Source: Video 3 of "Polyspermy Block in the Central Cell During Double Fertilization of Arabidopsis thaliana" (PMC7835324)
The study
The authors use a femtosecond pulse laser to hit the nucleus of single cells inside Arabidopsis ovules, or supply pollen carrying extra sperm cells, and film how sperm cells behave with the two female gametes, the egg cell and the central cell. Ovules lie on pollen germination medium beside a cut, pollinated stigma, and pollen tubes grow out to reach them (semi-in vivo assay).

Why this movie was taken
It is the untreated control, an ovule that was not irradiated. Magenta is HTR10-mRFP, marking sperm cell nuclei; green is H2B-GFP, marking nuclei of the ovule. Single panel. By the methods, each frame is a maximum-intensity projection of seven spinning-disc confocal planes 3 µm apart, taken every 5 min. The printed clock runs from -20 to 60 min; its zero was set by the authors relative to an event in the film. Scale bar 20 µm. The paper does not say what the second magenta pair at the right of the first frame is.

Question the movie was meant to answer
How do the sperm nuclei behave over time in an ovule that has not been irradiated, and where do they go?

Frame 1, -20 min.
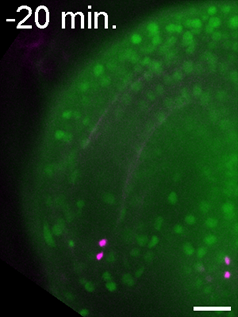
An Arabidopsis ovule is shown around the time of fertilization. Layers of maternal integument cells, whose nuclei carry H2B-GFP, enclose the embryo sac, the nucleus-poor interior flanked by two faint curved lines that are probably autofluorescent walls or cuticle. In Arabidopsis, a pollen tube enters through the micropyle, bursts in a receptive synergid and delivers two immotile sperm cells between the egg cell and the central cell. One sperm fuses with each, giving the embryo and the endosperm; after fusion, the female cell's actin cables move the sperm nucleus to its own nucleus (PMC10609895). This unirradiated ovule sets the normal course and timing against which laser-hit ovules can be judged.

At present the sperm have probably arrived but are still inside a pollen tube. Two compact, intensely HTR10-mRFP-labelled nuclei lie about 7 µm apart in the presumed micropylar region, just short of where the curved lines begin, where a tube would enter. A dim nucleus about 27 µm deeper is in the right place for the egg apparatus and may be a synergid's, though nothing here marks cell type; small nuclei beside the sperm look like maternal ones. A second, bright pair lies well away, among maternal nuclei, with a much dimmer pair of the same spacing about 12 µm from it. Both probably belong to other pollen tubes.

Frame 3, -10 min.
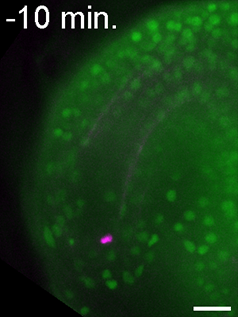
The two sperm are repositioning as a pair, with no sign that either has separated toward a female gamete. Over the first 5 min they turn about a nearly fixed midpoint while keeping their 7 µm spacing. By -10 min their HTR10-mRFP nuclei touch or overlap about 5 µm closer to the embryo sac, a shift larger than the ovule's slight drift. Overlap in the projection could exaggerate the closeness.

Both nuclei stay compact and bright, so their chromatin has not visibly decondensed. They still lie in the micropylar region, so they are probably being moved by cytoplasm inside a pollen tube that has nearly stopped advancing. In other Arabidopsis work the tube slows or stops when it meets the synergids (PMC4412406) and signals with them for 16–58 min before it bursts (PMC10879309). The tube is unlabelled, so a tube still creeping forward, or sperm already released there, cannot be excluded.

The bright second pair moved about 6 µm together, then disappeared, as sperm carried out of the imaged planes by another tube would. The dim pair near it is gone by -15 min. A different dim spot comes in at the edge of the view at -15 min and lies about 9 µm further in by -10 min, possibly sperm of a following tube.

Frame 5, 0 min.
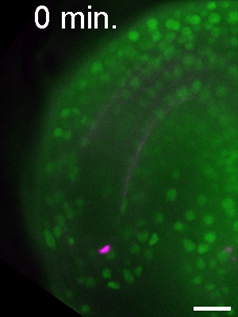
The two sperm are still together and keep shifting as a pair, without a sustained course. By -5 min their HTR10-mRFP nuclei were distinct again, about 5 µm apart. By 0 min they touch or overlap once more, about 5 µm farther from the sac while neighbouring maternal nuclei hardly moved. This back-and-forth, with chromatin still compact, fits sperm jostled by cytoplasm inside a pollen tube waiting at the micropyle.

The clearest change is on the female side. The dim nucleus between the waiting sperm and the sac interior, possibly a synergid's, keeps nearly all its H2B-GFP contrast at -10 min, looks smaller at -5 min and by 0 min is only a faint patch about 5 µm deeper. A neighbouring nucleus beside the curved wall keeps its signal. In other Arabidopsis work the receptive synergid dies as the tube bursts (PMC4412406), so this may be a synergid nucleus breaking down or being pushed aside by the tube. Leaving the imaged planes is just as possible, since another nucleus nearby also dims.

An outlying pair is dimly visible again and nearly still from -5 to 0 min. It may be the second pair back in focus, but it lies on the path of the dim spot that came in from the edge, so it could equally be a different pair.

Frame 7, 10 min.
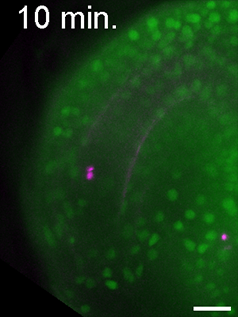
The pollen tube has most likely burst and discharged its sperm into the embryo sac. Between 0 and 5 min both HTR10-mRFP nuclei move about 40 µm deeper together, while neighbouring maternal nuclei barely move, and by 10 min they have hardly advanced further. Immotile sperm would not make such a sudden, shared move, so they were probably swept in by outflowing tube cytoplasm, perhaps after a last spurt of tube growth. The true speed is hidden between frames; in other Arabidopsis imaging, released sperm reach the egg cell in about 9 s (PMC9909283).

From 5 to 10 min the sperm stay about 3.5–4 µm apart and turn, one nucleus shifting 2–3 µm, their chromatin still compact. This may be the pre-fusion pause between egg and central cell. A very faint, broad H2B-GFP patch lies about 10–13 µm to their side; it could be the egg's nucleus or the faded nucleus displaced by the discharge, so neither gamete's nucleus is clearly identified.

The second pair also shifts about 7 µm by 5 min, then rests, its origin still unresolved.

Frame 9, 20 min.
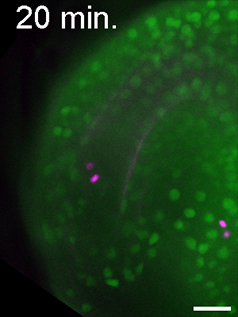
The two sperm have now parted, ending the brief pause after discharge, so each is probably beginning its own fusion with a female gamete. Their HTR10-mRFP nuclei go from about 3.5 to 6 µm apart by 15 min and 7 µm by 20 min, while neighbouring maternal nuclei stay put. Most of the separation is therefore quick. The timing fits other Arabidopsis imaging, where double fertilization takes about 7 min after discharge (PMC9909283) and sperm nuclei then move in different directions.

Most of the early parting comes from one sperm, which shifts about 3 µm sideways across the sac by 15 min and then about 1 µm back toward the micropylar end, where the egg should lie. The deeper sperm moves only 1 µm or so per step, edging inward by 20 min, and is probably the central cell's partner. These assignments are guesses, since neither female nucleus is identifiable beside them.

The deeper nucleus also dims over both steps while its sister is bright and compact at 20 min. Early chromatin decondensation could do this, but so could sinking out of focus; karyogamy is not shown.

The second pair moves about 7 µm together, mostly after 15 min, without separating, which again fits transport within a tube.

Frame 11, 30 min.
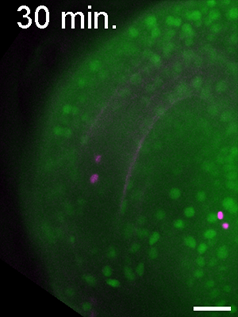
The two sperm nuclei now behave independently, so gamete fusion has probably occurred. The deeper one travels further into the sac, about 1.5 µm by 25 min and another 4–5 µm by 30 min, while its sister stays put. Their spacing grows from 7 to nearly 11 µm. In other Arabidopsis work, the central cell's actin pulls the sperm nucleus inward after fusion, whereas the egg's nucleus lies close by. That would explain this asymmetry, but neither female nucleus is identifiable, and membrane fusion is unlabelled.

The stationary nucleus dims over both steps and looks rounder and less sharp, as early chromatin decondensation would produce, though defocus could contribute. General bleaching is unlikely because the second pair stays bright. The deeper nucleus regains some signal at 30 min, so its earlier dimming was probably at least partly focal.

The second pair advances about 5 µm together after 25 min, still compact and unseparated, again like sperm inside a tube.

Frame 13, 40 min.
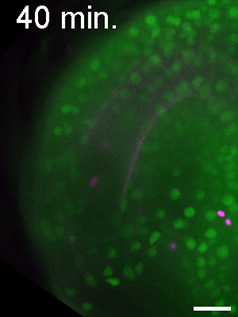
The deeper sperm nucleus is still being carried into the sac while its sister stays near its earlier place, which strengthens the idea that each now lies in a different female cell. The deeper HTR10-mRFP nucleus advances about 4 µm by 35 min and another 5 µm by 40 min, close to 1 µm per minute. Its sister shifts less than 2 µm, toward the micropylar end, so their spacing grows from 11 to about 21 µm. The steady, one-way course fits the central cell's actin pulling it, though actin is unlabelled.

The travelling nucleus stays fairly distinct at 35 min, then becomes faint and diffuse by 40 min. Chromatin loosening as it meets the central cell nucleus could cause this, but so could leaving focus; no female nucleus is identifiable there, so karyogamy is not shown. The sister's total signal roughly halves with little spreading, so decondensation alone does not explain its fading; loss of HTR10-mRFP or slight defocus may add to it.

The second pair turns and shifts only slightly, still bright. A faint single spot appears among maternal nuclei at 40 min, perhaps sperm from another tube.

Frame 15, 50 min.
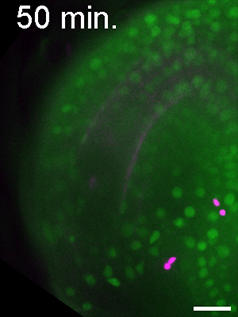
The travelling sperm nucleus has probably reached the central cell nucleus and is loosening its chromatin there. It moves only about 2 µm further into the sac by 45 min, slower than before, as its HTR10-mRFP signal spreads into a wider, weaker patch. By 50 min barely a haze remains. Spreading before fading fits decondensation during karyogamy, with HTR10-mRFP diluted into a larger nucleus, but defocus remains possible and no female nucleus is identifiable there. The sister stays put and keeps fading, more after 45 min, while its outline broadens only slightly. That could be slower decondensation in the egg together with some loss of HTR10-mRFP.

Another sperm pair is now resolved. The faint spot brightens by 45 min; by 50 min two compact nuclei about 4–5 µm apart lie roughly 9 µm away where it vanished, so it was probably this pair out of focus. With the second pair advancing about 5 µm by 45 min, then slowing, extra pollen tubes seem likely. Neither extra pair appears to be in the embryo sac, and both stay bright, arguing against general bleaching.

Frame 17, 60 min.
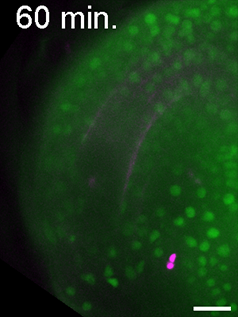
The two fertilizing sperm nuclei are probably finishing incorporation into their female nuclei on different schedules. The inner one's haze is barely perceptible at 55 min and lost by 60 min, as expected if its HTR10-mRFP is diluted in the central cell nucleus. The presumed egg partner has hardly moved, and persists as a weak, soft-edged spot, no fainter at 60 than at 55 min, consistent with slower incorporation. Defocus is not excluded, and neither karyogamy nor a later nuclear division is shown. This control's course is thus joint discharge, separation, then different journeys for each sperm.

The extra pairs remain apparently outside the sac. The second advances about 4 µm by 55 min; a dim pair of similar orientation, about 5 rather than 7 µm apart, then appears about 17 µm farther along, probably the same sperm carried by their tube and leaving focus. The newer pair shifts about 6 µm, its nuclei parting slightly, then mostly returns. That resembles the first pair's jostling before discharge, so its sperm are probably still inside a tube. Their bright, compact nuclei fit sperm that have not fused.

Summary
In Arabidopsis, immotile sperm reach the egg and central cell inside a pollen tube; after fusion, the female cell's actin moves each sperm nucleus. Here, from -20 to 0 min, two compact HTR10-mRFP nuclei shifted back and forth in the presumed micropylar region, probably still in a tube that had nearly stopped advancing. A dim nucleus between them and the sac interior, possibly a synergid's, faded from -10 to 0 min. Between 0 and 5 min both sperm moved about 40 µm deeper while neighbouring maternal nuclei stayed put, most likely because the tube burst. They stayed together until about 10 min, then parted by 15–20 min. The inner nucleus travelled about 14 µm between 20 and 40 min, spread and faded by 50 min and was lost by 60 min, as if joining the central cell nucleus. Its sister stayed near its post-separation position, dimmed from 25 min and persisted as a weak, soft spot, probably in the egg. Other pairs, at least two at a time at the start and again at the end, stayed apparently outside the sac, unseparated, probably in additional tubes.

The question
The movie answers this partly. It clearly shows the sequence: paired sperm nuclei (-20 to 0 min), a sudden shared displacement (0–5 min), a brief pause (5–10 min), separation (15–20 min), then inward travel by one while the other stays (25–40 min) and unequal fading (40–60 min). The authors' legend calls this typical double fertilization, with both nuclei moving toward their target nuclei. The pixels support that well for the traveller, at nearly 1 µm per minute toward the central cell's region; its sister moves only 3–4 µm in the 45 min after 15 min, mostly toward the micropylar end. Neither female nucleus is identifiable beside them. Gamete membranes are unlabelled, so fusion cannot be timed, and fading could include defocus, so karyogamy is not shown. One ovule also cannot define normal variation.

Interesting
The inner nucleus fades before its sister. The inner one spreads as it fades, which fits decondensation and dilution; the sister loses over three quarters of its total signal from 20 to 50 min while broadening only slightly, which suggests HTR10 loss or defocus as well. Confidence is moderate in the order, low in the cause. Finer z-stacks with egg and central cell nuclear markers, measuring total HTR10-mRFP, would separate these.

The first pair lingers for at least 20 min, shifting about 5 µm in and back, before the sudden move. In other work the tube signals with the synergids for 16–58 min before bursting (PMC10879309), so this is probably that exchange; the fading nucleus may be the receptive synergid's. Confidence is moderate for the pause, low for the nucleus. Label the tube membrane, synergid nuclei and synergid calcium, and compare *feronia* ovules.

The newest pair is resolved only at 50 min, after the presumed fusion, and shifts back and forth without discharging visibly. A late tube may still be attracted, or may be stalling as attraction ends. Confidence is moderate that it is a tube, low on its behaviour. Track labelled tubes for longer, with a synergid or LURE attractant reporter.

